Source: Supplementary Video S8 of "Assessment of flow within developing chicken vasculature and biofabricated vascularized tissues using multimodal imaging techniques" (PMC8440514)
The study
The authors grow chick embryos without their shell in a transparent PDMS artificial eggshell, and use several optical methods to map the blood vessels and the flow in them during development.

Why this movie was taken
It shows laser speckle contrast imaging, a label-free method in which moving blood blurs the laser speckle; the blur is converted to estimated perfusion (P est., ×10^4). Five columns show embryo development days (EDD) 3, 4, 5, 6 and 10. Top row: perfusion maps from above, blue low to red high; the colour scale differs between days. Bottom row: perfusion against time, drawn as the movie runs, in the region marked by the white square on each map; the vertical axes also differ and some do not start at zero. Exposure time is 10 ms for EDD 3-6 and 5 ms for EDD 10, so EDD 10 may not be directly comparable. Printed clock 0.00 to 9.98 s. Scale bars 5 mm.

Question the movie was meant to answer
How is blood perfusion distributed over the vasculature, and how does it vary over 10 s, on each development day?

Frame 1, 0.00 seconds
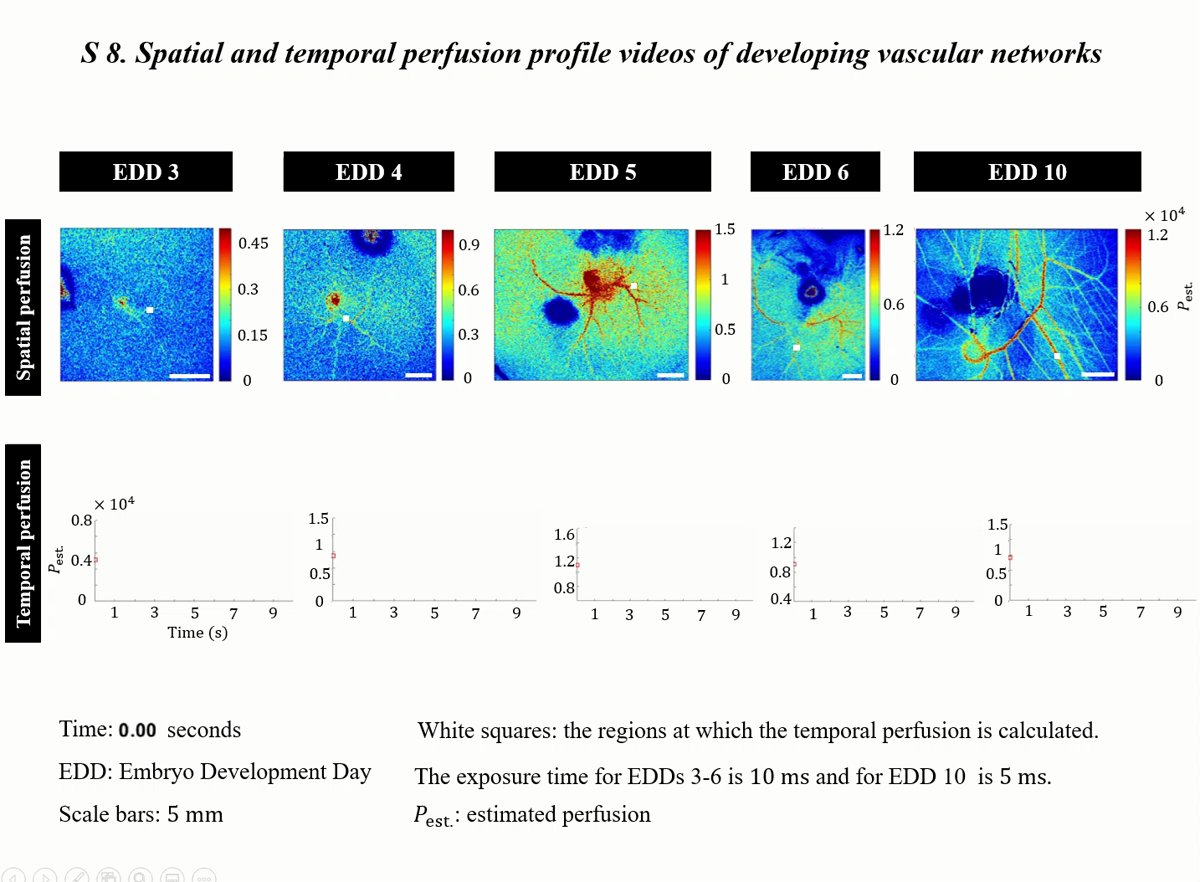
Five chick embryos at successive ages are each pumping blood from the heart through arteries into a capillary bed outside the body and back through veins. In early embryos this circuit mainly covers the yolk sac and brings in nutrients. By EDD 10 the chorioallantoic membrane is known to be the main gas exchanger, so the large vessels seen then probably belong to it. Moving red cells blur the speckle, so estimated perfusion reports motion, combining speed and the amount of moving blood. The 10 s recording can test whether each heartbeat's pulse reaches the sampled vessel.

At EDD 3 flow is only a faint central focus with a short tail, and at EDD 4 a stronger focus with thin vessels radiating from it; the focus is probably the heart and embryo. At EDD 5 the focus is broad and feeds thick, branching trunks. EDD 6 shows a curved vessel and side branches, and EDD 10 a long looping trunk with many tributaries. The quiet dark patches at EDD 10 are probably embryo body or pigmented eye, where low signal need not mean absent blood. The smooth round dark spots at EDD 3 to 6 are more likely surface reflections: at EDD 3 and 4 they lie away from the embryo.

The sampled sites start near 0.4, 0.8, 1.15, 0.9 and 0.85 ×10⁴. Different scales, sites and the EDD 10 exposure prevent a simple ranking by age, and one time point cannot yet show pulsation.

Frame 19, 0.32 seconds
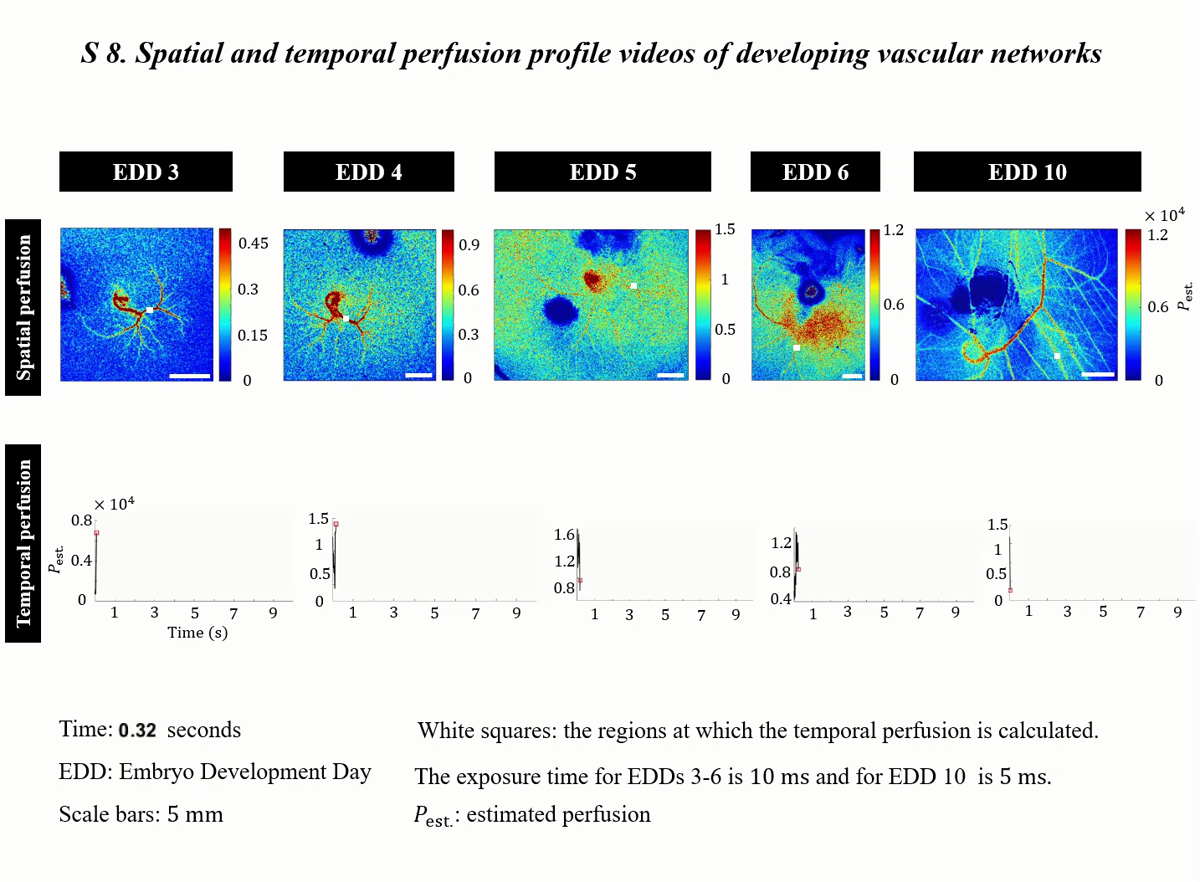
The heart is now driving separate pulses into the arteries, so red cells surge and then slow within a fraction of a second. The clock jumps to 0.22 s, so the first fifth of a second is not shown. At EDD 3 and 4 a beat arrives by 0.28 s: a curved channel at the heart or embryo, its trunk and its branches fill with fast-moving blood, and perfusion at the sampled sites climbs from near-zero troughs to about 0.65 and 1.4 ×10⁴. These are probably the vitelline arteries carrying systolic outflow to the yolk sac.

At EDD 5 the trunks fade while a compact central focus becomes active, probably the heart filling. At EDD 6 the branches surge, then the sampled value falls back to about 0.85 while a diffuse zone beside the inner end of the curved vessel stays high. In the study's brightfield video the EDD 6 embryo lies beside this vessel's inner end, so the zone probably includes the embryo and its heart. At EDD 10 the sampled branch drops to about 0.2 but the looping trunk stays steady, suggesting artery versus vein.

The sparse vessels I described at EDD 3 and 4 therefore reflected heartbeat phase rather than vascular immaturity. The embryos were recorded separately, so their differing phases carry no meaning.

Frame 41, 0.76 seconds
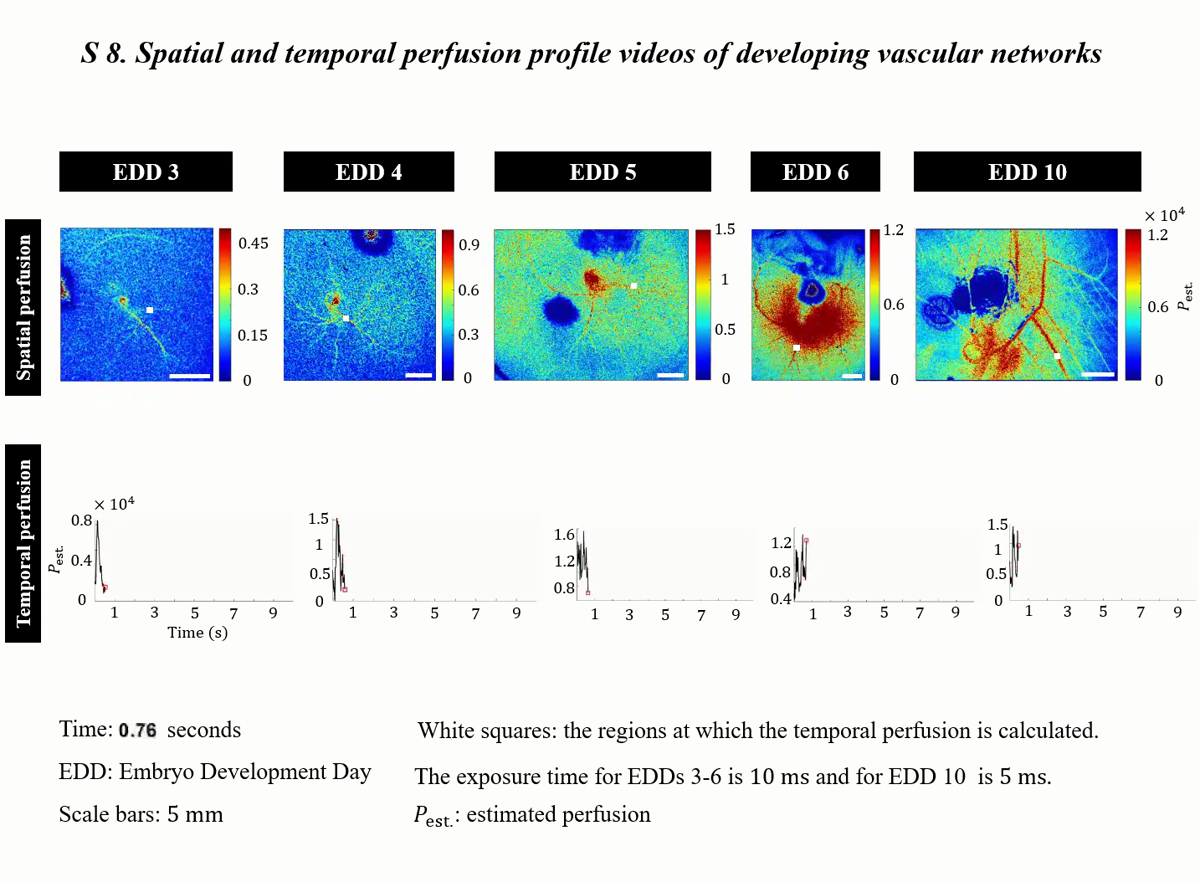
The hearts complete ejections and the arteries run down again, which separates pulsatile supply from steadier flow. At EDD 3 and 4 the sampled sites peak near 0.8 and 1.5 ×10⁴, then drop toward 0.1-0.2 as the curved channel and arterial branches fade. A slender vessel persists at EDD 3 and fine radial vessels at EDD 4, probably veins returning blood after the pulse has been damped.

At EDD 5 the focus is active first, the trunks surge outward and fade, and the focus then dims and recovers; this order fits a heart filling and ejecting. EDD 6 surges twice, roughly 0.3 s apart, suggesting about 200 beats per minute.

At EDD 10 the sampled branch surges at 0.46 and 0.72 s, about 0.26 s apart or 230 beats per minute, supporting an artery. Tissue below the dark body region brightens from about 0.40 s, before the first surge, and the signal then spreads widely between the vessels. Blood filling capillaries should follow the arteries, so this early glow probably reflects movement of the embryo or its membranes, which also blurs speckle. A dark strip beside the looping trunk widens during it. That strip was near zero in the first frame too, so it is probably a place where the estimate fails rather than slowed blood.

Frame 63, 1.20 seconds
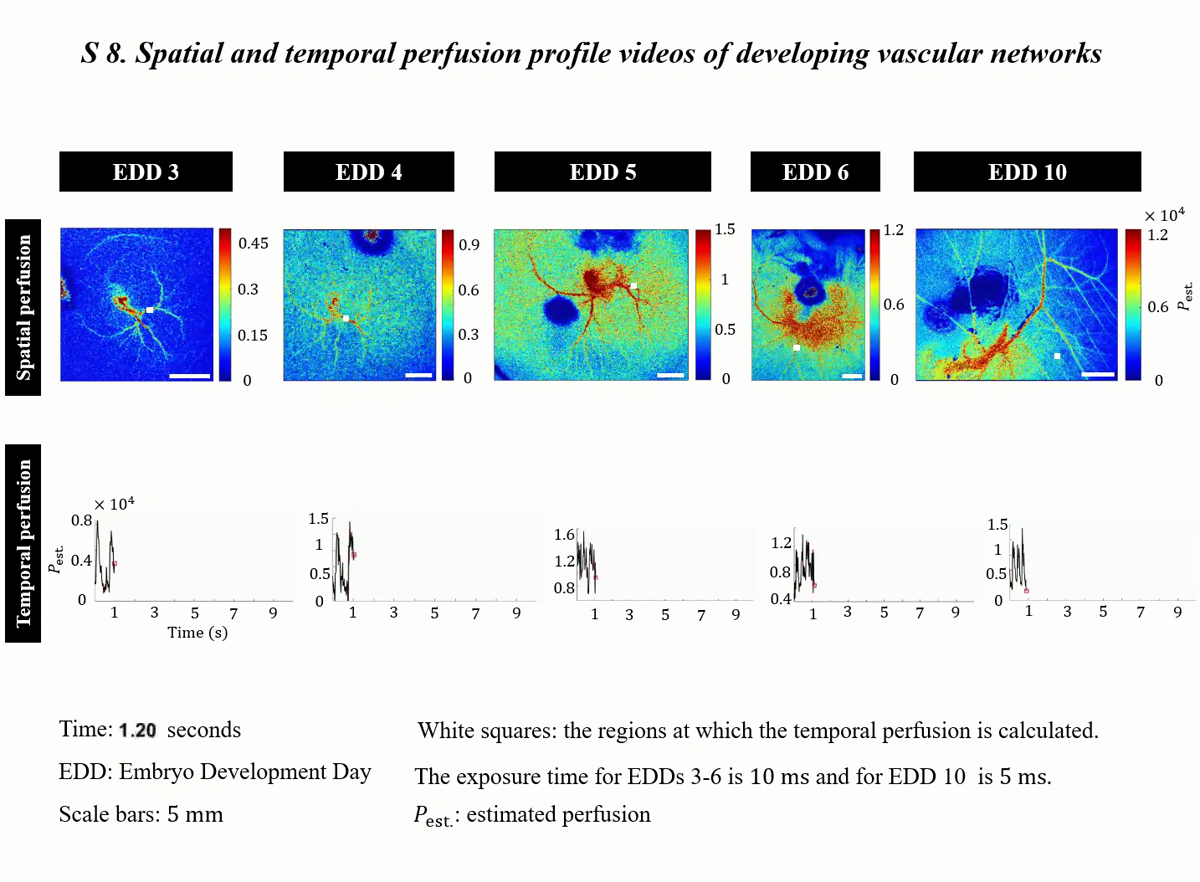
The hearts begin another round of beats, now resolving filling and ejection. At EDD 4, the central focus becomes active while the arteries are nearly still. The curved channel and branches then light up almost together at 0.92 s, and the sampled site jumps from near 0 to about 1.4 ×10⁴ before decaying. The focus is probably the filling heart, and the curve probably the dorsal aorta feeding the vitelline arteries. At EDD 3 the focus brightens only a little before ejection at 0.96 s and flares more strongly near 1.2 s, as the arteries run down and the heart can refill. Their beats are about 0.64-0.67 s apart, near 90 per minute. That is slow for these ages: about 150 per minute has been given for day-3 stages kept warm (PMC3402486), and a cycle near 0.43 s for day 4 (PMC1480523). Cooling outside the incubator could explain it.

The EDD 5 trunks surge, fade while the focus re-activates, then surge again about 0.35-0.4 s later, supporting the fill-then-eject order. At EDD 6 sampled perfusion falls to about 0.5-0.6, yet the diffuse zone stays raised.

At EDD 10 the sampled branch peaks again at about 1.0 s, then drops near 0.2. The looping trunk peaks with it but dips only slightly afterwards, as expected of a vein whose pulse is damped. A diffuse streak beside its lower channel brightens at the end and may be tissue movement.

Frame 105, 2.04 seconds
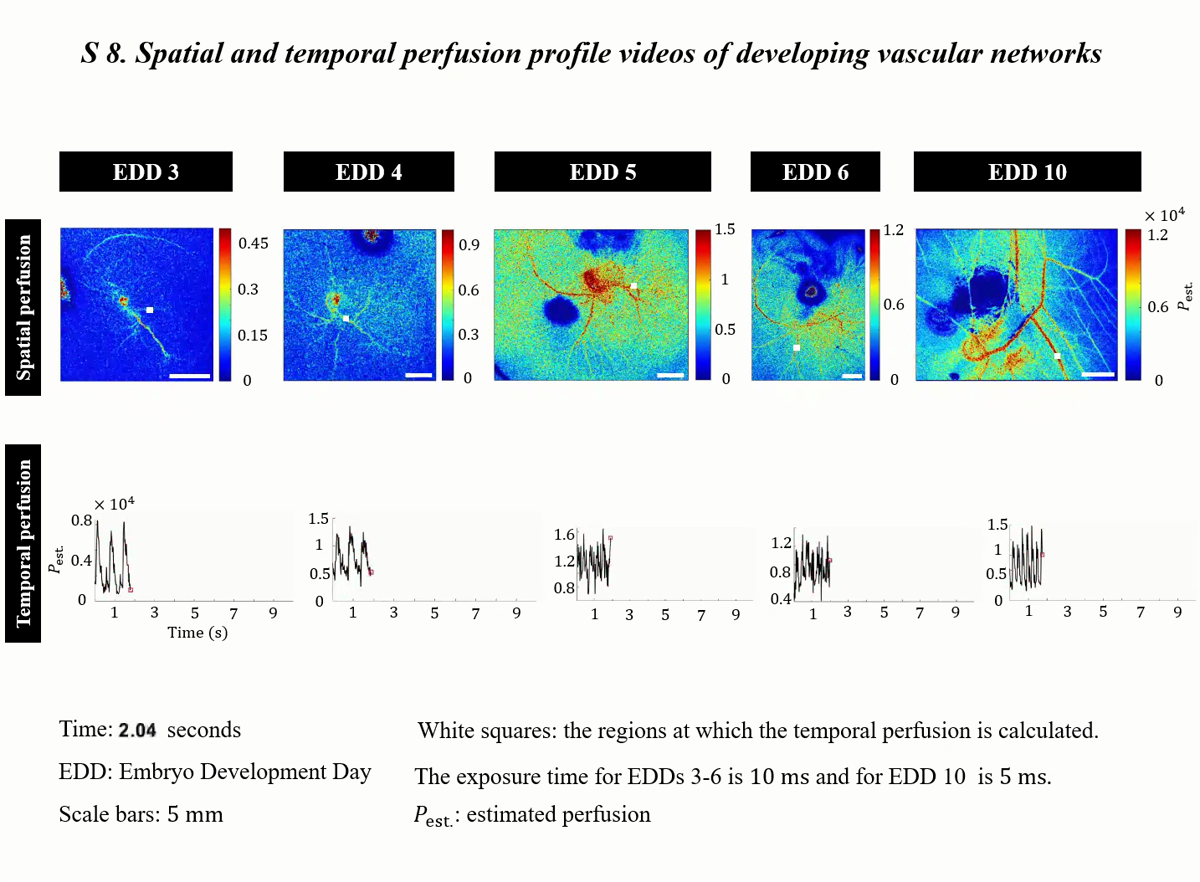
The embryos keep a regular rhythm, and arterial supply and return flow are now easier to tell apart. At EDD 3 and 4 each heart completes another cycle: the curved channel and branches fill, then run down, with the EDD 4 focus active just beforehand. At EDD 3 the slender vessel is nearly lost as ejection starts and grows strongest as the arteries empty and the focus flares again. EDD 4's fine radial vessels stay comparatively steady, so they stand out once the arteries have emptied. Such delayed or steady flow fits veins refilling the relaxed heart, though neither map shows flow direction.

EDD 5 trunks surge at about 0.3-0.4 s intervals. EDD 6 surges at about 0.3 s, and its diffuse zone now drops too, so I was wrong to call it sustained. The EDD 10 branch surges every 0.26 s, about 230 per minute, together with a straight trunk that probably supplies it. The looping vessel rises with these surges but swings far less, as a vein with a damped pulse would.

The EDD 4 curve has been rescaled, lifting its earlier troughs to about 0.5, so my "near 0" readings were unreliable.

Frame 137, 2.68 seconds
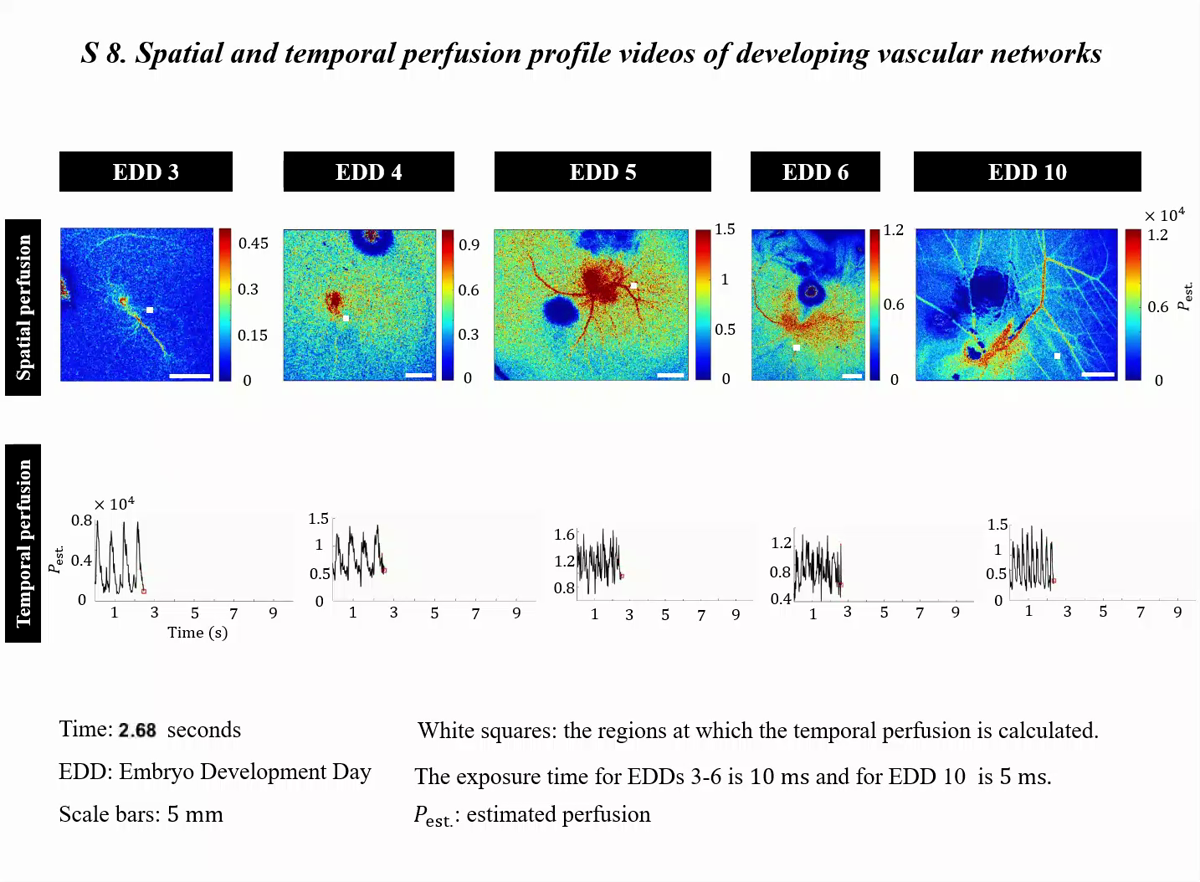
The hearts keep their rhythm through another round of beats, while the maps show that not all of the signal follows vessels. At EDD 3 and 4 one more cycle runs: the arteries fall quiet, the curved channel and branches fill, sampled perfusion peaks near 0.75 and 1.4 ×10⁴, and the branches empty. By the end the EDD 4 focus is active again with few vessels visible, so the heart is probably refilling. The EDD 4 signal between vessels is raised then, but it flickers from frame to frame across the whole field, including beyond the vascular area. No capillary flow or heart-driven motion would do this; a change in the recording, such as vibration, is likelier.

At EDD 5 the focus brightens at about 2.54 s and the trunks follow at about 2.60 s; by the end both are strong together, as expected during ejection. The sampled trace is nevertheless low, about 0.95, so map and trace are not simply in step.

At EDD 10 the straight trunk and sampled branch surge twice, about 0.25 s apart, then dim while the looping vessel dips only slightly, again favouring artery and vein.

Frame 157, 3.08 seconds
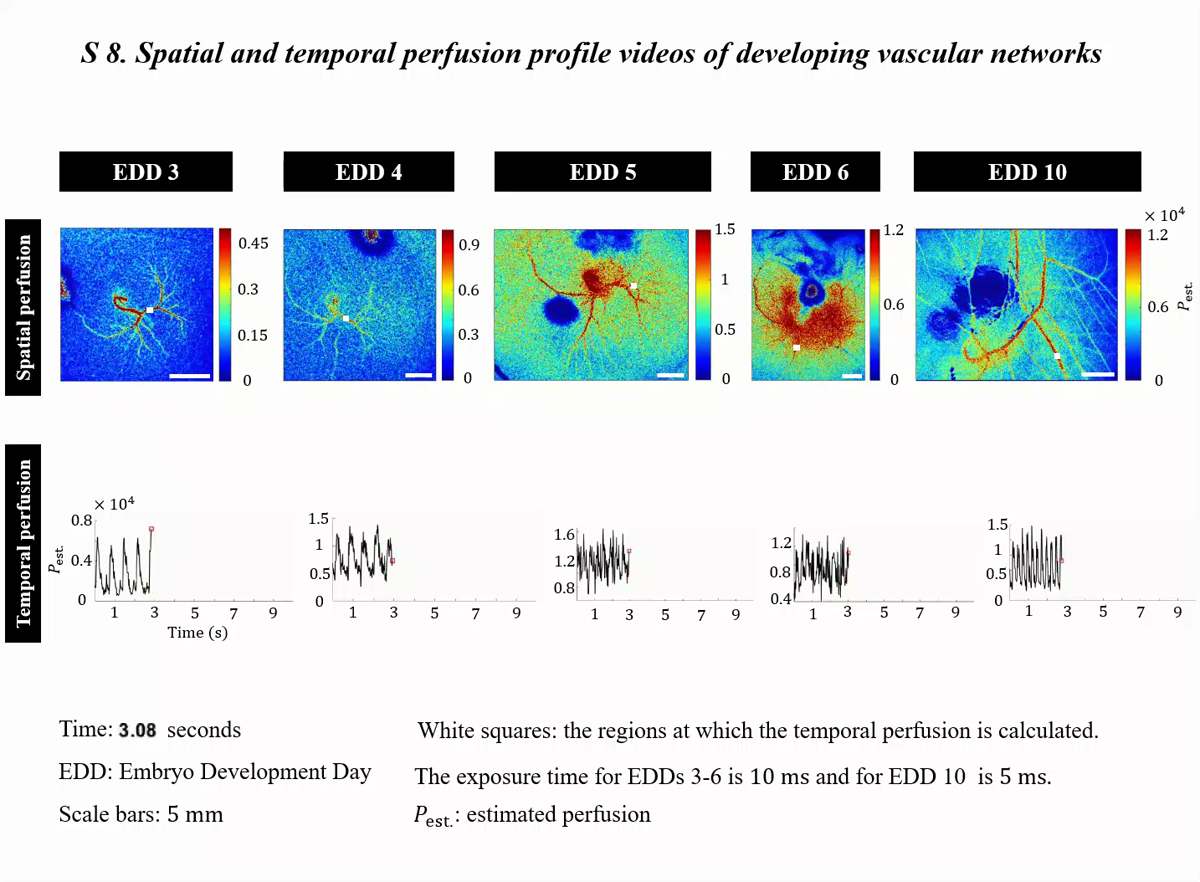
The hearts run another beat. At EDD 4 the curved channel fills at 2.80 s, and the arteries then surge to about 1.3 ×10⁴ and empty, leaving fine radial vessels. The signal between the vessels is lower by the end, but it flickers from one frame to the next, inside and outside the vascular area alike. Its fading therefore says nothing about capillary flow. EDD 3 is caught in ejection: the focus brightens slightly, then the curved channel and arteries fill and the sampled site jumps to about 0.7.

At EDD 5 the focus and trunks fade, then a compact focus re-activates while the trunks are almost silent, and the trunks surge next, the same fill-then-eject order as before. The sampled trace rises about 0.1 s after the map, so the mismatch is probably a display delay.

EDD 6 surges twice, first along distinct branches, then as a broad glow around the embryo that hides them. The second may include embryo movement. At EDD 10 the straight trunk and sampled branch surge together twice.

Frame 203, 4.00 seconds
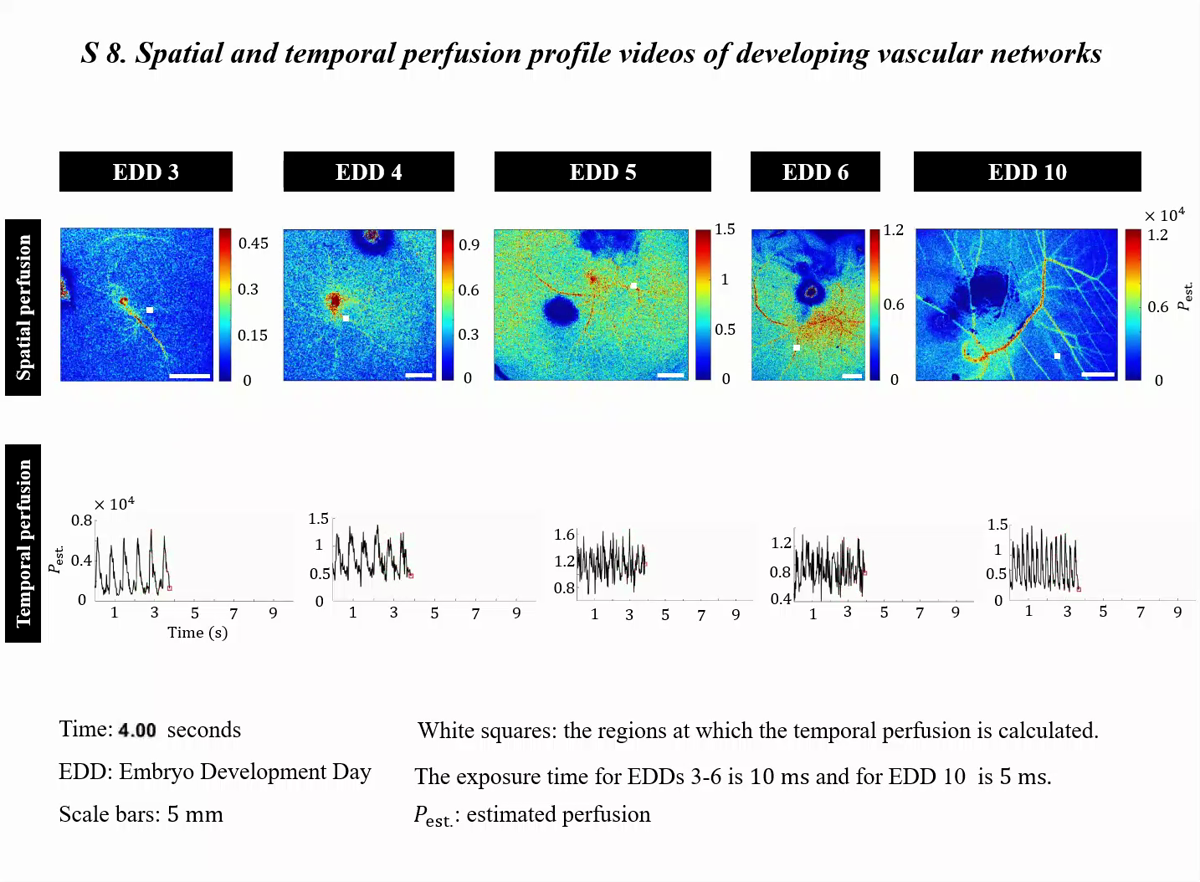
The hearts keep filling and ejecting, and the return vessels look tied to the filling phase. At EDD 3 and 4 another full cycle runs: arteries empty, the curved channel and branches surge, then the sampled sites fall to about 0.1 and 0.45 ×10⁴. The slender EDD 3 vessel strengthens as the arteries empty and the focus flares, and nearly vanishes as ejection begins, as expected of a vein filling the relaxed heart. In chick embryos, ventricular filling is known to have a passive phase followed by an active one from atrial contraction (PMC1480523). EDD 4 ends with its focus active and its vessels nearly silent, just before the next ejection.

At EDD 6 the broad glow shrinks and fine branches reappear, so it was masking vessel flow.

At EDD 10 the looping vessel rises with the arterial surges, which come every 0.26 s, but decays more slowly and never falls as far. This is a damped, in-step pulse rather than an opposite phase, and still fits a vein.

